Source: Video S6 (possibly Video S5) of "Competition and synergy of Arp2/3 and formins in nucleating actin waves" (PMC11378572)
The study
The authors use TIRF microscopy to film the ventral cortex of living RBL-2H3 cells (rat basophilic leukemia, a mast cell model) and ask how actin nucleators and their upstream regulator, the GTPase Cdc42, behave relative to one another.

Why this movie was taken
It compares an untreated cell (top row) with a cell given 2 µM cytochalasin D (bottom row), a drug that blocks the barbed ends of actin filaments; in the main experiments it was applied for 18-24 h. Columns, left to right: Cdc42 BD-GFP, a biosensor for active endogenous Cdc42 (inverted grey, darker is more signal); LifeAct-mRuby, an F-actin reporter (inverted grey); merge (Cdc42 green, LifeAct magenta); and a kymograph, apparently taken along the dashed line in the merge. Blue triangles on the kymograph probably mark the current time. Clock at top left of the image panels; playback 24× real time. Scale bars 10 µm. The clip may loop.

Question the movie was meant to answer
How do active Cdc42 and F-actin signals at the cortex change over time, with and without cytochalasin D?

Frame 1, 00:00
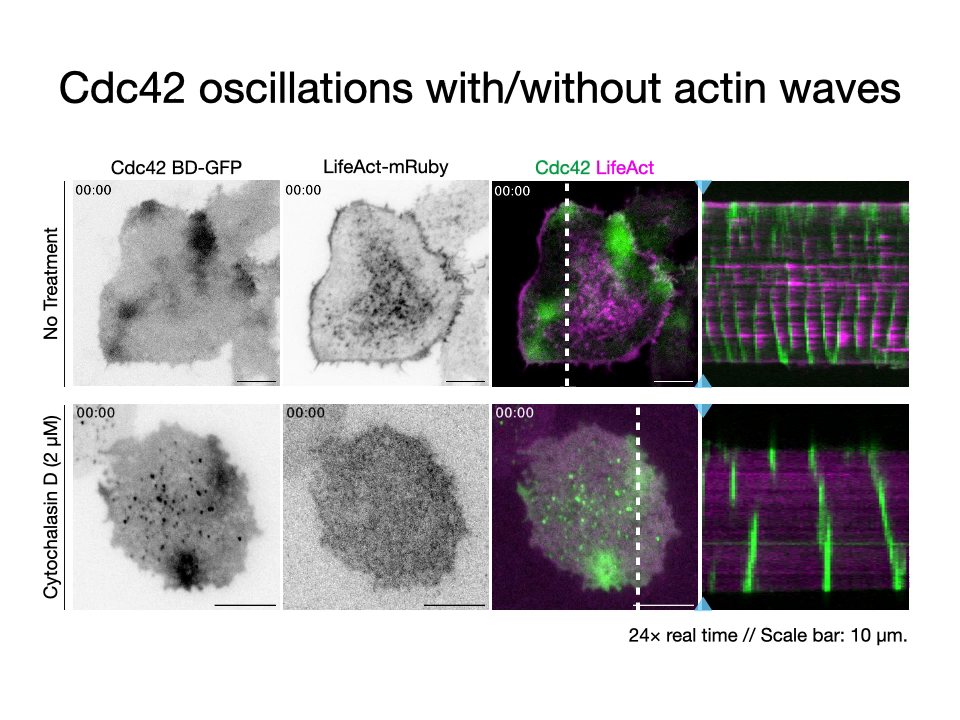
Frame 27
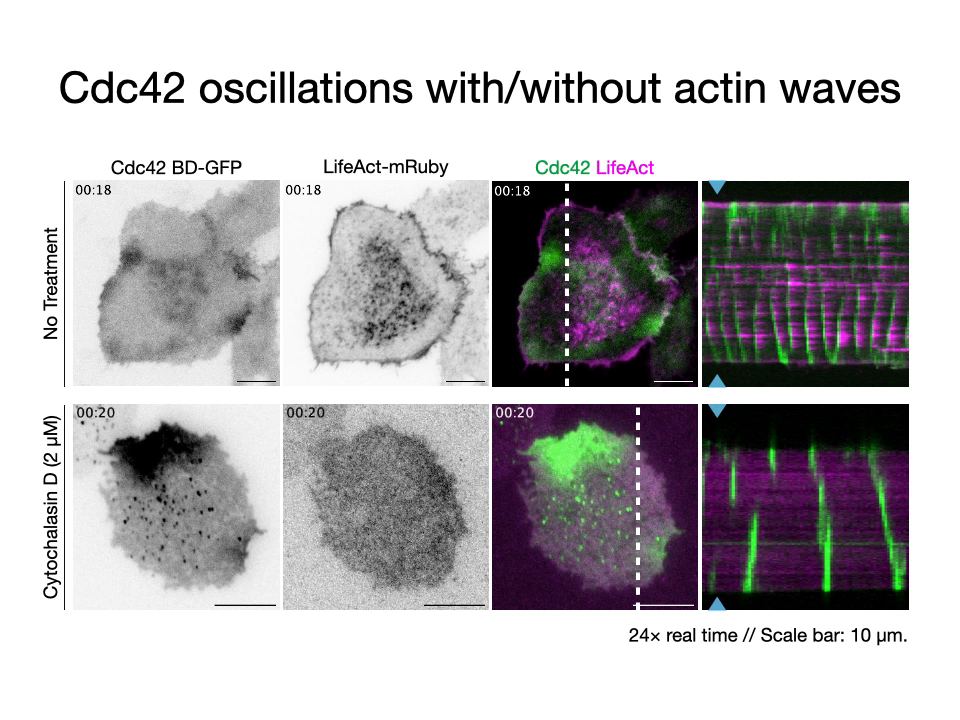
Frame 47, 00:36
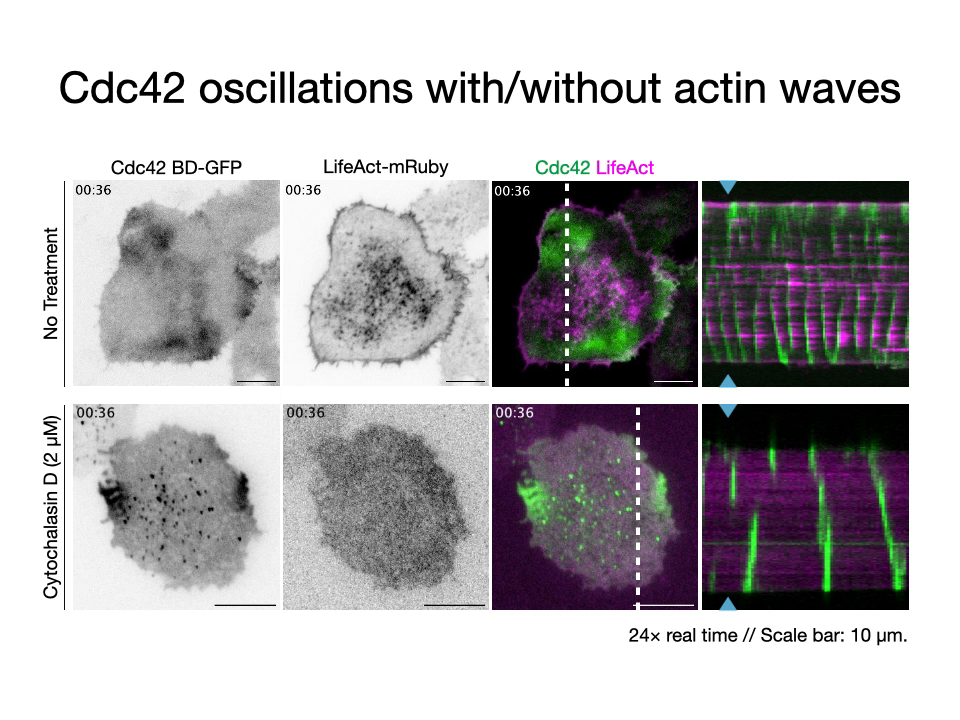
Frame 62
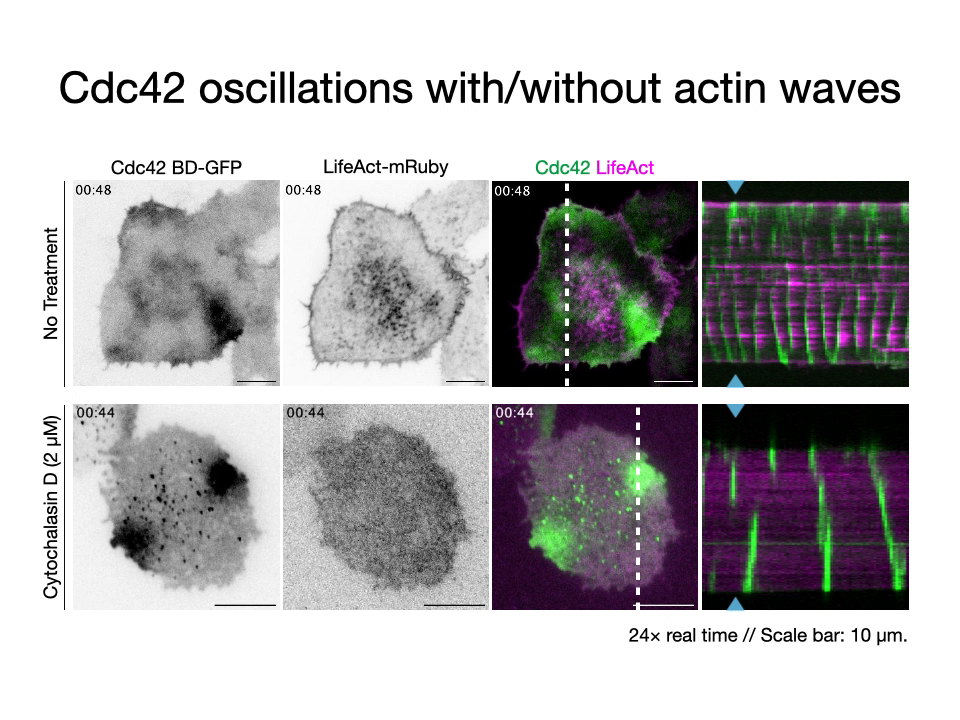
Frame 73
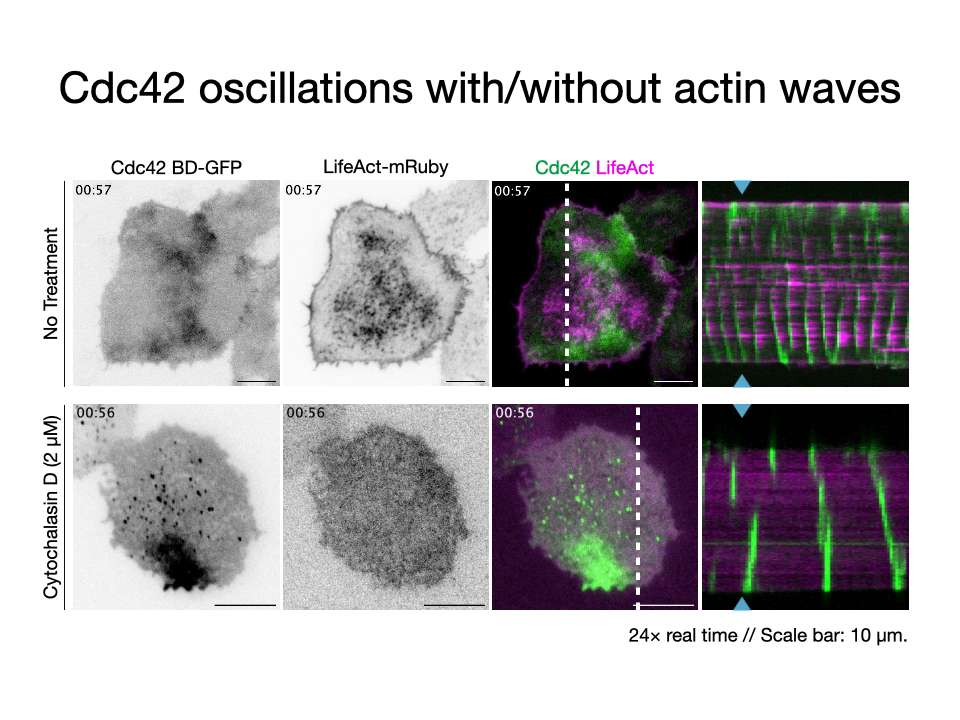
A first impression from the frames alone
Without actin waves, Cdc42 pulses become rarer, less regular and slower to travel, rather than stopping. The notes give a typical refiring interval of about 24 s untreated and about 80 s, irregular, under drug, with travel of roughly 1 µm/s versus 0.4-0.7 µm/s. The kymographs show the same contrast: dense, regular bands versus a few sparse ones. If actin were only a passive output, timing should not change. Actin could help reset the cortex, lower the threshold or supply a pacemaker. Long drug exposure, cell-to-cell variation and sensor level are alternatives, because there is one cell per condition.

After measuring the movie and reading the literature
Cdc42 pulses slow but persist without actin waves
When a drug removes visible actin waves from mast cells, pulses of the regulator Cdc42 return about three times less often, which the paper already reports; they also spread somewhat more slowly in the few cells measured here, but are not consistently less regular.

First, what is untested: wave speed was not compared in the same cell before and after drug, and nothing here tests cause. This movie offers one analysed cell per condition.

Within that limit, Cdc42 pulses persist under cytochalasin D but return about every 76 s instead of 24 s, across peak thresholds and in all four quadrants of each cell. In one companion drug movie, four of five pulsing cells have intervals of 66-177 s; a bright fifth cell, at 42 s, overlaps two untreated neighbours at 33-45 s.

Travel is slower too: 1.25 against 0.73 um/s by arrival-time fits that recover synthetic waves, or 1.27 against 0.77 over 9 and 8 wave events. Five of five pulsing cells in the companion movie run at 0.45-0.80 um/s. But strips of the untreated neighbours give only 0.89-1.01, so the difference may be small. Pulse width, 8.5 against 12.5 s, is weaker still: neighbours are 10.9-11.7 s.

"Less regular" is unresolved. Over the full recording relative variation looks equal. Matched to three intervals the drug cell is more variable, 0.31 against 0.22-0.24, which supports the reader. It does not repeat: three of five companion drug cells are at 0.18-0.19, two are higher, and the paper's drug trace in Figure 3B is nearly regular.

The main result is the paper's. It states the longer cycle time citing this movie, plots 14 and 32 cells, shows recovery, and includes the reader's proposed control: Figure 3H follows one cell through acute drug, about 21 to 36 s by my eye count. Figure S4 shows other cells pausing or losing Cdc42 waves.

The best explanation is lost delayed inhibition from the actin network. The paper's model has Arp2/3 recruit SHIP1 to restrain Cdc42, and Arp2/3 inhibition lengthens the Cdc42 interval from 25.3 to 32.5 s. That is far less than chronic drug, so this route is probably not the whole story. Long-exposure adaptation and membrane mechanics remain open; in mast cells osmotic shock lengthens period without changing speed, and latrunculin A is said to act similarly.

What is left as new is a modest, few-cell speed difference. Measuring slopes in the paper's existing before-and-after recordings would settle it.

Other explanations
(1) Cell-to-cell variation or sensor level. For: one pair here; untreated neighbours are 33-45 s and 0.89-1.01 um/s, so untreated cells do vary. Against: Fig 3C and same-cell Fig 3H for period. Whole cause of period change 0.03; of speed change 0.3.
(2) Slow adaptation to 18-24 h drug. For: chronic about 80 s, acute same-cell about 36 s by eye. Against: slowing appears within minutes. Contributor 0.5; sole cause 0.05.
(3) Smaller footprint. For: smaller drug cell. Against: in mitotic mast cells period rises with size, the opposite, though in mitosis. 0.1.
(4) Membrane mechanics rather than lost chemical feedback. For: hyperosmotic shock prolongs period in mast cells and latrunculin A is said to act similarly. Against: speed did not change there. 0.3.
(5) Sampling, threshold or display artefact. Against: synthetic and threshold tests. For: saturation and different frame interval. Period 0.02; speed 0.1.
(6) Actin as pacemaker whose loss makes timing irregular. For: matched CV 0.31 versus 0.22-0.24 in this pair. Against: 0.18-0.19 in three of five drug cells, Fig 3B nearly regular. 0.1.

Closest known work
Nearest outside the source: PMC5762918 (opened, passages): mast cell cortical waves about 1 um/s; hyperosmotic shock prolongs period with no significant speed change, and latrunculin A is said to act similarly (its Supplementary Fig 16 not seen); its model uses actin as delayed negative feedback. Same: actin loss slows the period in the same cell system. Differs: other drug, FBP17 marker, antigen-stimulated cells, speed unchanged under osmotic shock.
PMC11378572 (source, opened): same experiment; period quantified, reversed and reproduced acutely. Left as new: only local speed under drug, from few cells.
PMC9206115 (opened, passages): starfish oocyte Rho waves; partial latrunculin broadens waves and makes them chaotic, extreme loss stops propagation. Differs: Rho, other cell.
PMC6413885 (opened, passages): Dictyostelium patches persist in latrunculin; threshold sets wave speed. Differs: other network.
PMC13281794 (opened, passages): mitotic mast cell period scales with cell size. Differs: mitosis, no actin drug found in the passages.
PMC11259211 (abstract only): yeast branched-actin endocytosis enables Cdc42 reactivation.

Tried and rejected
My earlier statement that relative irregularity is simply absent: withdrawn, because the matched-cycle test reversed it in this pair (0.22-0.24 versus 0.31) although it does not repeat in 3 of 5 other drug cells. Pulse widening as a finding: dropped, since dim untreated neighbours are nearly as wide (10.9-11.7 s). Supplement-9 intervals in a check: 1.5 times too long because every third frame is a duplicate; recomputed in checks. Automatic scale-bar reading failed in supplements 9 and 11, so speeds in a check for them are void. A check returned nothing. Coarse sampling at 6 s inflates untreated speed to 2.02. Residual actin waves in supplement-9: Cdc42-LifeAct correlation is weak (peak 0.07-0.14) in every cell, similar in dim cells, so bleed-through cannot be excluded and nothing is claimed.

